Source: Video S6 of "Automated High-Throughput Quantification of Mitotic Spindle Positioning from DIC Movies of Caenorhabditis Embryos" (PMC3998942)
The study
The authors wrote ACT, an ImageJ macro that follows both centrosomes (spindle poles) in label-free DIC movies of one-cell nematode embryos. It searches for smooth, low-granularity discs in the granular cytoplasm.

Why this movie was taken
It is the macro's output for Video S5, a wild-type Caenorhabditis species 10 (strain JU1333) embryo. Anterior is left. There is no fluorescence; colours are software overlay: cyan for the anterior and magenta for the posterior centrosome, circles and boxes for the search, a black line with the distance between the two in µm, and coordinates in brackets, probably µm. BB and SC are the relative boundary-box and scanning-circle settings. The yellow dots are not explained. Acquisition was normally 2 frames per second at 0.129 µm/pixel, 23°C. The printed clock reads 104.00 s in the first usable frame and 209.50 s in the last; the frame count suggests this interval may be shown twice (unsure). No scale bar.

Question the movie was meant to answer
Where are the two centrosomes over time in this embryo, and do the overlaid marks stay on them?

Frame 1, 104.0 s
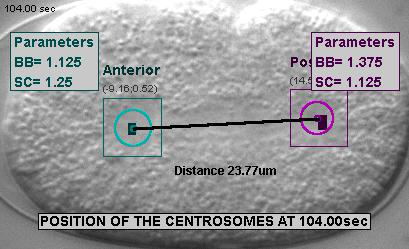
This one-cell embryo is preparing to divide unequally, and its spindle already looks well elongated and displaced toward the posterior, which suggests anaphase. Each spindle pole is a centrosome that nucleates microtubules; yolk granules are largely excluded from around it, so in unlabelled DIC the centrosome appears as a smooth disc in granular cytoplasm. In *C. elegans*, cortical GPR-1/2–LIN-5 complexes anchor dynein, which pulls on astral microtubules. PAR polarity makes the pull stronger at the posterior, so the spindle shifts that way, rocks and lengthens, and the furrow then cuts a larger anterior and a smaller posterior cell. Species 10 probably uses similar machinery, though this movie cannot show the molecules.

Here the poles are 23.77 µm apart, nearly half the embryo's length, with a smoother band of cytoplasm between them where the spindle lies. If the coordinates are measured from the cell centre, the posterior pole (about 14.5 µm) lies farther out than the anterior one (9.16 µm). The axis is slightly tilted, as rocking would produce, but one frame cannot establish motion. A shallow cortical notch just posterior to mid-cell may be the beginning of the furrow. Both circles lie over plausible centrosome sites; the following frames will test whether they stay there.

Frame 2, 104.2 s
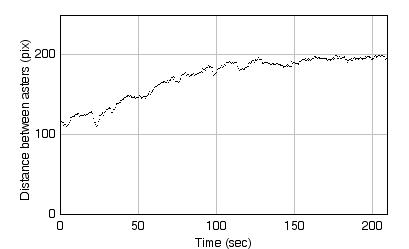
The spindle more than half again lengthens over the recorded run, and this summary of pole separation supports the anaphase reading: at 104 s the embryo is near the end of elongation. The plot covers about 0–209 s, so it is not a new moment in the cell. Separation hovers near 115–128 pixels (about 15–16 µm at 0.129 µm/pixel), then climbs from about 25 s to 110 s at roughly 0.1 µm/s, with a pause near 45–55 s. It levels off near 195 pixels (25 µm). In *C. elegans*, cortical dynein pulls the poles apart while the spindle midzone resists; the plateau probably marks those forces coming into balance.

The drop of over 2 µm near 23 s recovers within seconds. A brief recoil of the spindle or a centrosome tracking slip could both cause it; pure rocking could not, because turning the spindle barely changes its length. Distance alone cannot separate them, nor show which pole moved.

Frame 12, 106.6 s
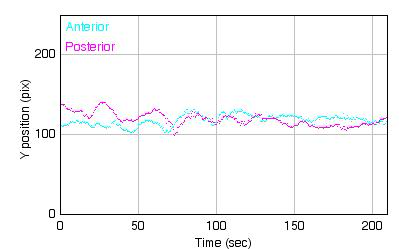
The spindle rocks from side to side while it elongates, then settles, which supplies the motion that one tilted snapshot could not show. This plot covers the whole run, with Y mostly measuring displacement across the cell. The posterior centrosome already swings about 20 pixels (2.7 µm) one way between 19 and 27 s, returns about 24 pixels (3 µm) by 38 s, and swings about 32 pixels (4 µm) between 62 and 74 s. The anterior one swings up to 30 pixels. Swings become smaller and slower after about 130 s, as separation plateaus.

In *C. elegans*, opposing cortical dynein pulls, alternately winning and yielding, drive such rocking with the two poles out of phase. Here, between about 45 and 100 s, the poles mostly rise and fall together, the posterior lagging by about 3–5 s, so the spindle also translates sideways. That lag lets them oppose each other briefly, near 72 s and again near 115 s.

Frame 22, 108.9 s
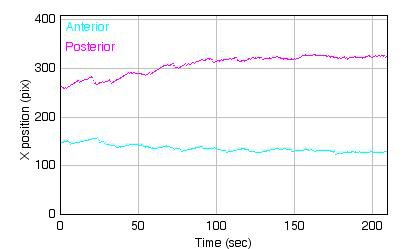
The posterior pole does most of the lengthening, which answers which pole moved. Along the long axis it advances about 63 pixels (8 µm) toward the posterior, while the anterior pole retreats only about 20 pixels (2.6 µm). The spindle's midpoint therefore shifts nearly 3 µm posteriorly as it elongates. This fits a stronger posterior pull, as known from *C. elegans*, although the positions do not measure force. The posterior pole advances in bursts, stalling at about 45–57 s, and has made most of its advance by 100 s.

Over the first 20 s both poles move posteriorly on balance, before sustained elongation, so the whole spindle is probably already being displaced.

At the 23 s dip the posterior pole drops anteriorly by about 16 pixels (2 µm), the anterior pole follows seconds later, and neither snaps back. It coincides with the posterior pole's first large sideways swing. A slip of one centrosome's track would not explain that sequence well; a real jerk of the whole spindle is more likely, although tracking error may add to its size.

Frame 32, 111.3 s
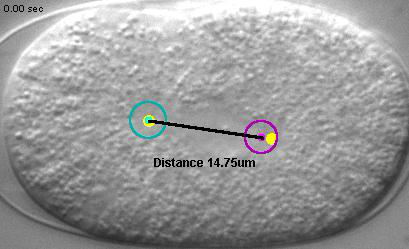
The spindle is back at its starting state, short and centred, because the clock has reset to 0.00 s: this is the recording beginning again, not a shrinking spindle. The poles are 14.75 µm apart, a little under a third of the embryo's length, and the spindle's midpoint lies close to mid-cell. Posterior displacement therefore develops mostly after this point, as the position traces indicated. No nuclear envelopes are visible around the smooth central cytoplasm, so the spindle is probably assembled and in metaphase or just before it, although the chromosomes are not resolved. No deep furrow is present.

The spindle is already tilted by about 8°, so a tilt alone need not mean rocking. Faint rows of granules angle toward the anterior pole, probably aligned along astral microtubules.

Both circles lie over plausible, smooth centrosome regions. The dots are probably the positions an operator marked by hand to guide the macro: the anterior dot agrees with the tracked pole to about 0.3 µm, but the posterior dot lies about 1.3 µm away, so that pole's exact starting position is less certain.

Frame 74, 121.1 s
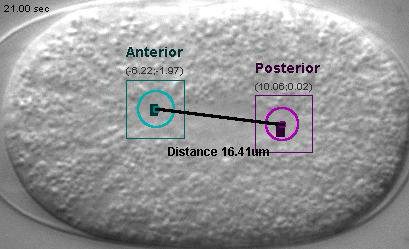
The spindle is now being carried toward the posterior as a unit. Between 10.5 and 21 s on the clock both poles move about 1 µm that way, while their separation barely changes (16.2 to 16.4 µm). In *C. elegans* such displacement begins in metaphase, when cohesin still joins sister chromatids and the spindle resists stretching. That probably applies here too, though chromosomes are unresolved.

A brief lengthening came first: from 3.5 to 10.5 s separation rose from 14.6 to 16.2 µm, as the anterior pole first moved anteriorly before reversing. By 21 s the midpoint lies nearly 2 µm behind the coordinate origin, which roughly matches mid-cell, so displacement precedes sustained elongation. A stronger net posterior pull would explain this.

The posterior pole also moves about 2 µm toward one side by 19 s and then turns back, while the anterior moves less, so the tilt falls from about 14° to 4° and starts to rise again: the first half of a rocking swing. The circles remain over smooth cytoplasm, but the posterior circle sits about half a micrometre anterior of the smoothest patch, so its position is less exact than the anterior one's.

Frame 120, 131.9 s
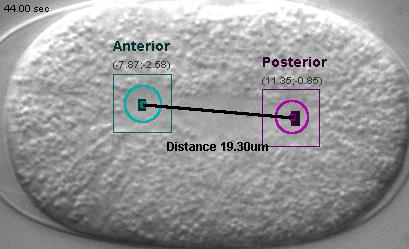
The spindle begins sustained elongation, probably anaphase B: after cohesin is cleaved, it can yield to pulling from both ends. Pole separation first drops from 16.4 to 14.4 µm between 21 and 23.5 s on the clock, mainly because the posterior pole jerks anteriorly. It recovers to about 16 µm by 26 s, reaches 17.4 µm at 32 s, slips back 0.8 µm at 33 s, then climbs to 19.30 µm at 44 s. After the recovery the average is nearly 0.2 µm/s.

The poles take turns. Until 36.5 s the anterior pole moves about 2 µm anteriorly, while the posterior pole falls back and only partly recovers. The posterior pole then advances nearly 2 µm in 7.5 s, and the anterior pole drifts after it. The posterior pole's dominance thus develops later, and the midpoint's earlier displacement was partly undone before resuming.

Rocking also becomes clear: the posterior pole finishes a swing of about 2.7 µm away from the anterior pole's side by 27 s, then returns about 3 µm by 40 s, while the anterior moves little. This probably reflects stronger but unbalanced cortical dynein pulling there.

The smooth cytoplasm around the posterior pole makes both the retreat and the swing, favouring real movement, although its retreat looks smaller than the 2 µm marked.

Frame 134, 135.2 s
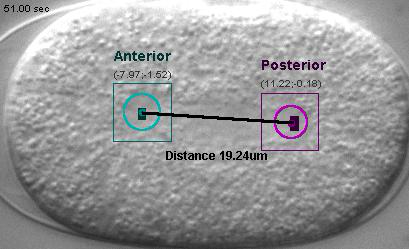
Elongation pauses while the spindle shifts sideways, back toward the cell's long axis. Pole separation stays within 18.9–19.3 µm from 44 to 51 s on the clock and ends where it began, so the dips, only a few pixels, are not clear shortening. This confirms the pause in the summary plot: outward pulls and midzone resistance are probably briefly in balance.

The sideways movement starts late. The anterior pole is nearly still until 47.5 s, then moves about 1.1 µm in 3.5 s. The posterior pole follows about a second later, by about 0.6 µm, and the smooth midzone shifts with them. Because both go the same way, tilt falls only from about 5° to 4°: this is mostly translation. The anterior pole now leads, whereas the posterior did most of the earlier swinging. Unequal cortical pulls across the cell, or astral microtubules recentring the spindle, could cause this.

Both circles stay over smooth cytoplasm, the posterior one about half a micrometre from the centre of its smoothest patch.

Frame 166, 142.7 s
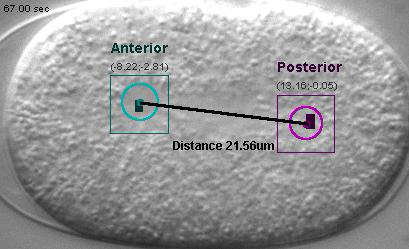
Elongation resumes, with the poles again taking turns. Separation rises from 19.11 µm at 53.5 s on the clock to 21.56 µm at 67 s, about 0.18 µm/s, and is fastest near 60 s. Until 61.5 s the anterior pole creeps about 0.8 µm anteriorly; the posterior pole first slips back, then from 59 s advances nearly 2 µm in 8 s. The anterior pole then follows it by about 0.5 µm, and the midpoint shifts about 1.2 µm posteriorly. This burst fits stronger net posterior cortical pulling, partly transmitted through the midzone, though force is not measured.

The sideways motion reverses at both poles: the anterior turns at about 57–59 s, the posterior a few seconds later. The anterior swings 1.8 µm away from the long axis and the posterior only 0.8 µm, so tilt roughly doubles to 7°. That reversal makes the preceding shift look like part of an oscillation rather than lasting recentring; astral centring may still supply a restoring force. Both circles remain over smooth cytoplasm.

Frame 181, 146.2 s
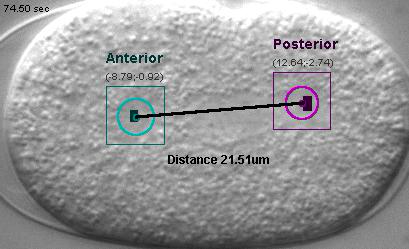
The spindle pivots across the cell's long axis: its tilt passes through zero at about 72 s on the clock and changes from roughly 7° one way to 5° the other within 7.5 s. The posterior pole moves about 2.7 µm sideways and the anterior pole 1.9 µm the opposite way, mostly after 69.5 s; the smooth midzone turns with them. This is counter-phase rocking, which arises here because the posterior pole lags the anterior and has not yet turned when the anterior reverses.

In *C. elegans*, dynein pulling on one side wins as opposing motors let go, until resistance from bent or pushing astral microtubules helps reverse the swing. That probably happens here too.

Net elongation stops: separation peaks at 22.40 µm, then returns to 21.51 µm as the posterior pole retreats about 1 µm anteriorly. Its roughly 1.7 µm sideways leap from 72 to 73.5 s goes about 1 µm farther than the smooth cytoplasm around it, so the end of the leap is probably tracking error, but the smooth region makes the same reversal and the rotation is real.

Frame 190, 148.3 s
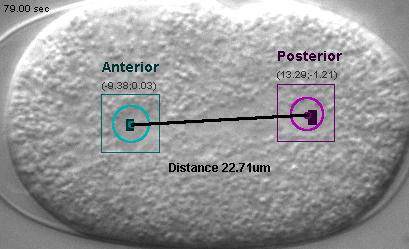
The spindle elongates again, this time almost symmetrically. Pole separation stays near 21.5 µm until 76.5 s on the clock, then reaches 22.71 µm by 79 s, passing its previous peak at about 0.5 µm/s. From 76.5 s the anterior pole advances about 0.5 µm outward and the posterior pole 0.65 µm together, so the turn-taking of earlier bursts does not apply here. The midpoint barely shifts, so this burst lengthens the spindle without displacing it further. Roughly matched net cortical pulls, with the midzone yielding between them, would explain this, though active midzone sliding is also possible.

The posterior pole has reversed its sideways swing, moving back about 1.5 µm toward the long axis, fastest in the first second, while the anterior pole continues about 1 µm the same way. Counter-phase motion thus gives way to shared movement, and tilt falls from 5° to 3°. The centrosome marks still overlie smooth cytoplasm.

The cortex on one side, smooth through the 44–51 s pause, now has a distinct shallow notch about 3 µm posterior to the spindle's midpoint. It was only a faint dent near 67 s. It is probably the first sign of furrowing.

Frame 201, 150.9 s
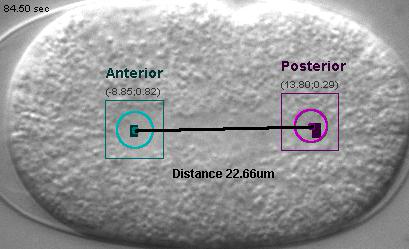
The spindle is again carried toward the posterior as a unit, while elongation pauses. From 79 to 84.5 s on the clock both poles move about 0.5 µm posteriorly, but their separation only fluctuates between 22.5 and 22.9 µm. The anterior pole's drift is strikingly steady, about 0.1 µm/s, whereas the posterior pole's advance is uneven. After the nearly balanced burst just before, the net pull probably favours the posterior again. The midzone appears to resist further stretching, so the anterior pole is probably drawn along, although weaker anterior pulling would look the same.

Both poles also continue sideways together. The anterior pole moves about 1 µm by 81.5 s, then roughly holds its position, while the posterior pole covers 1.5 µm overall and reaches the long axis. The smooth midzone shifts with them, supporting real spindle motion. The posterior pole's catching up reduces tilt from 3° to about 1°, but brief reversals of similar size make the exact rotation uncertain.

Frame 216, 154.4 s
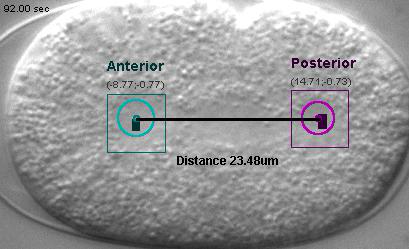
The spindle resumes lengthening and swings back across the cell's long axis. From 84.5 to 90.5 s on the clock the posterior pole advances about 1 µm outward, and the midpoint moves roughly 0.8 µm posteriorly. The anterior pole then shifts 0.5 µm outward within 1.5 s, taking separation to 23.48 µm. Such a sequence could reflect posterior pulling, then anterior pulling as the midzone yields. The smooth cytoplasm around the anterior pole makes the same slow drift and return, so both are probably real, although the drift's almost perfectly uniform 0.1 µm/s may come from how the macro steps.

Both poles have reversed their sideways motion and move toward the notched side, fastest after 88.5 s, when each covers more than 1 µm in 3.5 s. From 89.5 s they travel level, with tilt near zero, and the smooth midzone follows. This translation fits a net pull on both asters toward one side, perhaps aided by astral centring. The notch looks slightly sharper, consistent with early one-sided furrowing, but clear ingression is not established.

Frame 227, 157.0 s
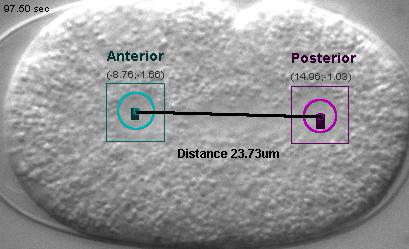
Spindle elongation slows as the cell nears the plateau in the summary plot, while the sideways swing continues. From 92 to 97.5 s on the clock, pole separation rises only from 23.48 to 23.73 µm, peaking at 23.95 µm. The posterior pole makes most of this gain, advancing about 0.4 µm from 93 to 94.5 s, while the anterior pole barely moves along the axis. Posterior pulling probably still slightly exceeds midzone resistance. The anterior pole keeps the position reached by its earlier jump, so that jump was not a transient mismark.

Both poles first slip back, then move toward the notched side again, no longer level: the posterior leads until 95.5 s and then holds, whereas the anterior covers about 0.9 µm in the last second. Tilt therefore passes from about 1° one way to 1.5° the other. Uneven cortical pulling on the two asters could cause this, but the midzone does not clearly jump, so tracking may exaggerate that final step. The notch does not measurably deepen.

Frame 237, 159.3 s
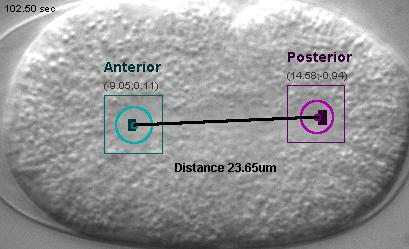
The spindle turns back from the notched side and pivots across the long axis, without net elongation. From 97.5 to 100 s on the clock the anterior pole lingers, while the posterior pole creeps about 0.5 µm farther toward that side. The anterior pole then swings 1.5 µm back to the axis, mostly after 101 s, and the posterior recovers only about 0.5 µm. Tilt passes from 1.5° one way, through zero near 100 s, to 2.5° the other. Astral centring or a switch in the balance of cortical pulling could reverse the swing, with the anterior aster now responding more strongly; the midzone's rotation is hard to confirm by eye.

Pole separation drops 1.1 µm within 1 s, almost wholly at the posterior pole, and returns to 23.65 µm. The smooth cytoplasm there also retreats, by roughly 0.5–1 µm, so part of the drop is probably a real recoil of that pole, perhaps as some posterior pulling lets go. Tracking may exaggerate its abruptness, since the anterior pole barely responds. The small posterior gain of the preceding seconds is lost with it. The notch has not clearly deepened.

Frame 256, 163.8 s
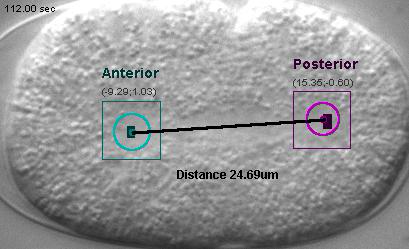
The cell is starting to furrow on its second side while the spindle pivots at nearly constant length. Opposite the notch the cortex bends inward by about 1 µm, and a thin sliver of clear space opens outside it by 112 s on the clock. In *C. elegans*, actomyosin contraction at the equator would do this, and it probably does here.

Reported pole separation rises from 23.77 to 24.69 µm between 104 and 107.5 s, then stays at 24.5–24.7 µm. Much of that gain is insecure, because the smooth cytoplasm around the anterior pole does not move outward with its mark; the posterior advance of nearly 0.8 µm is somewhat better supported. Outward pulls and midzone resistance are probably close to balance.

Sideways, the posterior pole first moves about 0.8 µm away from the notched side. From 109 s the poles oppose each other: the anterior moves 0.8 µm away from the notch, the posterior 0.5 µm toward it. Tilt grows from about 1° to 4°, renewed counter-phase rocking that fits the position traces near 115 s. The anterior mark's 1 µm excursion toward the notch at 107.5 s is probably tracking error, because the smooth region does not follow.

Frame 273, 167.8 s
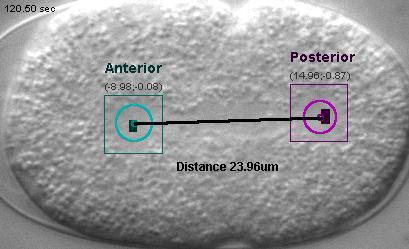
The cell is now furrowing from both sides: the small indentation opposite the notch widens and becomes clear by 120.5 s on the clock, and the two nearly face each other. Both lie about 1 µm posterior to the spindle's midpoint, which is itself about 3 µm posterior to the coordinate origin. In *C. elegans*, midzone and astral signals activate RhoA, and actomyosin contraction then forms the furrow there, so the spindle's displacement would make the daughters unequal. Ingression is still shallow.

The reported separation falls from 24.69 to 23.39 µm by 115 s, mainly at the posterior pole, then recovers to 23.96 µm. The smooth regions around the poles stay nearly as far apart throughout, about 23.5 µm, and the midzone does not clearly shorten. Most of this fall therefore probably corrects an overestimated length, although the posterior pole may recoil by about half a micrometre.

Tilt stays near 4–5° until 119 s, then drops to 2° as the anterior pole moves toward the notch and the posterior pole moves away, each by about 0.5 µm. This suggests another, smaller counter-phase swing.

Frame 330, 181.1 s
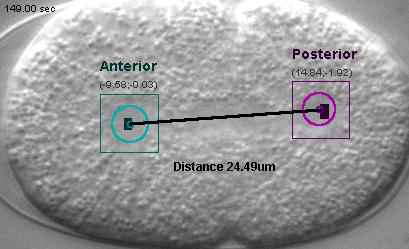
The embryo is moving from spindle elongation into cytokinesis. The indentation opposite the notch sharpens into a small cleft by 149 s on the clock, and the notch narrows while its bright tip reaches about 1 µm deeper, so the cortex is now furrowing on both sides. Both remain within about 1 µm of the spindle's midpoint, as expected if midzone and astral signals focus actomyosin contraction. In *C. elegans*, the ring commonly closes unilaterally, one edge leading (PMC12013513).

Elongation is slowing: separation peaks near 25.4 µm at 127 s, slides back to about 23.9 µm by 144–148 s, then returns to 24.49 µm. The smooth regions around the poles change less, staying near 23.6–24.5 µm, and the midpoint wanders by less than 1 µm. Outward pulling and midzone resistance are probably near balance.

Rocking is also dying down. Tilt briefly reverses, to about 2° at 128.5 s, and returns by 134.5 s. The posterior pole then creeps about 1.4 µm toward the notched side over 14.5 s, while the anterior barely moves sideways, leaving a 4° tilt. This slower motion fits weakening, still unequal cortical pulls, though force is not measured. Both circles stay over smooth cytoplasm.

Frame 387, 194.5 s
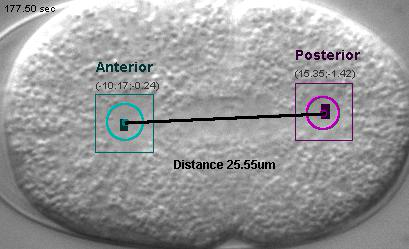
The cell's furrow advances mainly from the notched side while the spindle makes a last slow gain in length. Below the notch a narrow, granule-poor seam extends inward toward the spindle, roughly 4 µm between about 145 and 177.5 s on the clock. It is probably the thin furrow itself, or its edge slightly out of focus, pushing granules aside. The cleft opposite becomes broader without clearly deepening, and lies within about 1.5 µm of the spindle's midpoint. Continued actomyosin contraction probably drives both, with the notched side leading.

Separation rises from 24.49 to 25.61 µm by 163.5 s, then stays mostly at 25.1–25.8 µm. The posterior pole makes this gain, advancing 1.3 µm, then slips back about 0.8 µm. In the last few seconds the anterior mark jumps about 0.7 µm outward, but the smooth region around it does not, so that step is insecure. The spindle still shifts along its axis at nearly constant length, as expected if pulling continues at both ends and the midzone couples the poles.

Tilt varies between about 1° and 4° without reversing, which fits damped rocking. Both circles remain over smooth cytoplasm.

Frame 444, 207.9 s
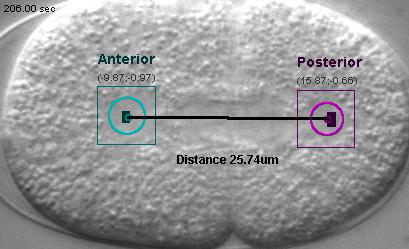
The cell is now clearly in cytokinesis, and both sides take part. The granule-poor seam below the notch lengthens until it nearly meets the smooth spindle cytoplasm by about 200 s on the clock, while the cleft on the opposite side narrows into a fold and deepens by only about 0.5 µm, mostly after 191 s. The notched side therefore probably leads, as in the unilateral ring closure known from *C. elegans* (PMC12013513), although the seam may partly be furrow membrane lying just out of focus. The fold lies within about 1 µm of the spindle's midpoint, itself about 3 µm posterior to the coordinate origin, so the posterior daughter should be smaller, though division is not complete.

The spindle slowly aligns with the long axis. Tilt peaks near 4° at 182.5 s and falls unevenly to slightly beyond zero by 206 s, mainly because the posterior pole moves about 1.6 µm away from the notched side; the anterior pole shifts less, the opposite way. This gradual return looks more like damped recentring than renewed rocking, probably as cortical pulling weakens and astral centring dominates.

Separation dips to 24.68 µm at 184 s, then creeps to 25.74 µm, no longer than before, so elongation has essentially plateaued. Both circles remain over smooth cytoplasm.

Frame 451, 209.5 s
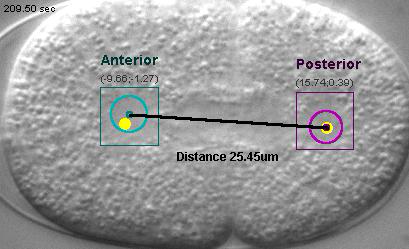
The cell ends the recording in early cytokinesis, with its spindle near full length. From 206 to 209.5 s on the clock, pole separation fluctuates between 25.74 and 25.12 µm, ending at 25.45 µm. This supports a plateau, probably with weakening cortical pulls balanced by midzone resistance. The seam below the notch and the fold opposite it both stay near the spindle's midpoint, without clearly deepening in so short a time.

The spindle's tilt passes further beyond zero, to about 2° by 207.5 s, and the smooth region around the posterior pole moves with it, so the recentring probably ends in a small real overshoot. The final rise to nearly 4° is different: it comes from a 0.8 µm posterior jump, away from the notched side, within 0.5 s, which the smooth region and midzone do not share. The last posterior mark coincides with its dot, which is probably a hand-placed position, so the jump probably marks the change from tracked to hand-marked centre.

Both circles still lie over smooth cytoplasm, so the large-scale displacement, elongation and rocking seem real. However, the anterior centre lies about 1.4 µm from its own dot, so movements of that size or smaller remain uncertain.

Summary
The one-cell embryo positions its spindle off-centre before dividing unequally. Times are from the printed clock. At 0 s the spindle is near mid-cell, with poles 14.75 µm apart. By 21 s it has moved nearly 2 µm posteriorly, at 16.41 µm. After a brief recoil to 14.4 µm, sustained elongation, probably anaphase B, begins near 25 s and proceeds in bursts, reaching 22.71 µm at 79 s and about 24 µm by 105–120 s. Slow gains then take it to about 25.5 µm. The posterior pole does most of the lengthening. The spindle rocks from about 19 s, before sustained elongation, and its swings become smaller and slower after about 130 s. A later survey gave this strain, *C. doughertyi* JU1333, the longest mean oscillation, 369 s (PMC5794175), so this run may not contain all of it. A notch forms on one side by about 75–79 s; the opposite cortex indents from about 105–112 s. From about 145 s a granule-poor seam, probably the leading furrow, extends from the notch nearly to the spindle, while the opposite cleft folds in less. Division is not completed.

In *C. elegans*, cortical dynein, stronger at the posterior, pulls astral microtubules while the midzone resists and astral centring restores position. Similar machinery probably acts here, but the movie shows neither molecules nor forces.

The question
The movie largely answers this. Along the long axis, the reported anterior and posterior positions are −6.22 and 10.06 µm at 21 s, −9.38 and 13.29 at 79 s, −9.29 and 15.35 at 112 s, and −9.66 and 15.74 at 209.5 s. Both circles stay over cytoplasm much smoother than their surroundings, least clearly at the posterior pole during its fast swing near 67 s. Compared with the centres of the smooth patches in the unmarked recording of this embryo (Video S5), they are usually within about 0.6 µm, but the posterior one strays about 1.2 µm near 20–26 s and the anterior one 0.5–1 µm for much of the time after 80 s. The large-scale displacement, elongation and rocking are therefore convincing, and the recoils at 23 and 98 s are at least partly real. The anterior excursion at 107 s, the end of the posterior leap at 73 s and the posterior jump at 209 s are probably tracking errors. The dots, seen only in the first and last tracked frames, are probably hand-placed marks, as in the macro's tutorial. They agree with the anterior track at the start and the posterior track at the end, and miss by about 1.3–1.4 µm at the opposite ends, as expected if the anterior pole was followed forward and the posterior backward. Micrometre-scale movements remain uncertain.

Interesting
1. The poles often move sideways together, the posterior lagging by 3–5 s, between about 45 and 100 s, with a counter-phase pivot near 72 s. This could mean loose coupling between two pole oscillators, or translation added to rocking. I am fairly sure of the pattern, because the smooth patches show the same lag. Labelled centrosomes in several embryos would test it; dynein or GPR-1/2 depletion would test the mechanism.

2. Elongation alternates with pauses, notably at 44–51 s, and the poles often take turns advancing. Intermittent pulling or stepwise midzone yielding could cause this. I am fairly sure of the main pause, less of the smaller bursts, because the macro tends to move each mark in small steps one way and jumps the other. Laser cutting of the midzone or one aster would separate real causes.

3. The two sides furrow differently: the notch comes about 30 s before the opposite indentation, and its seam runs some 6 µm further inward between about 140 and 200 s while the opposite cleft deepens by less than 1 µm. This fits unilateral ring closure, known from *C. elegans* (PMC12013513), with the notched side leading. I am confident of the asymmetry in this view, less that the seam is furrow membrane in focus. Myosin imaging in three dimensions and repeated embryos would test it.

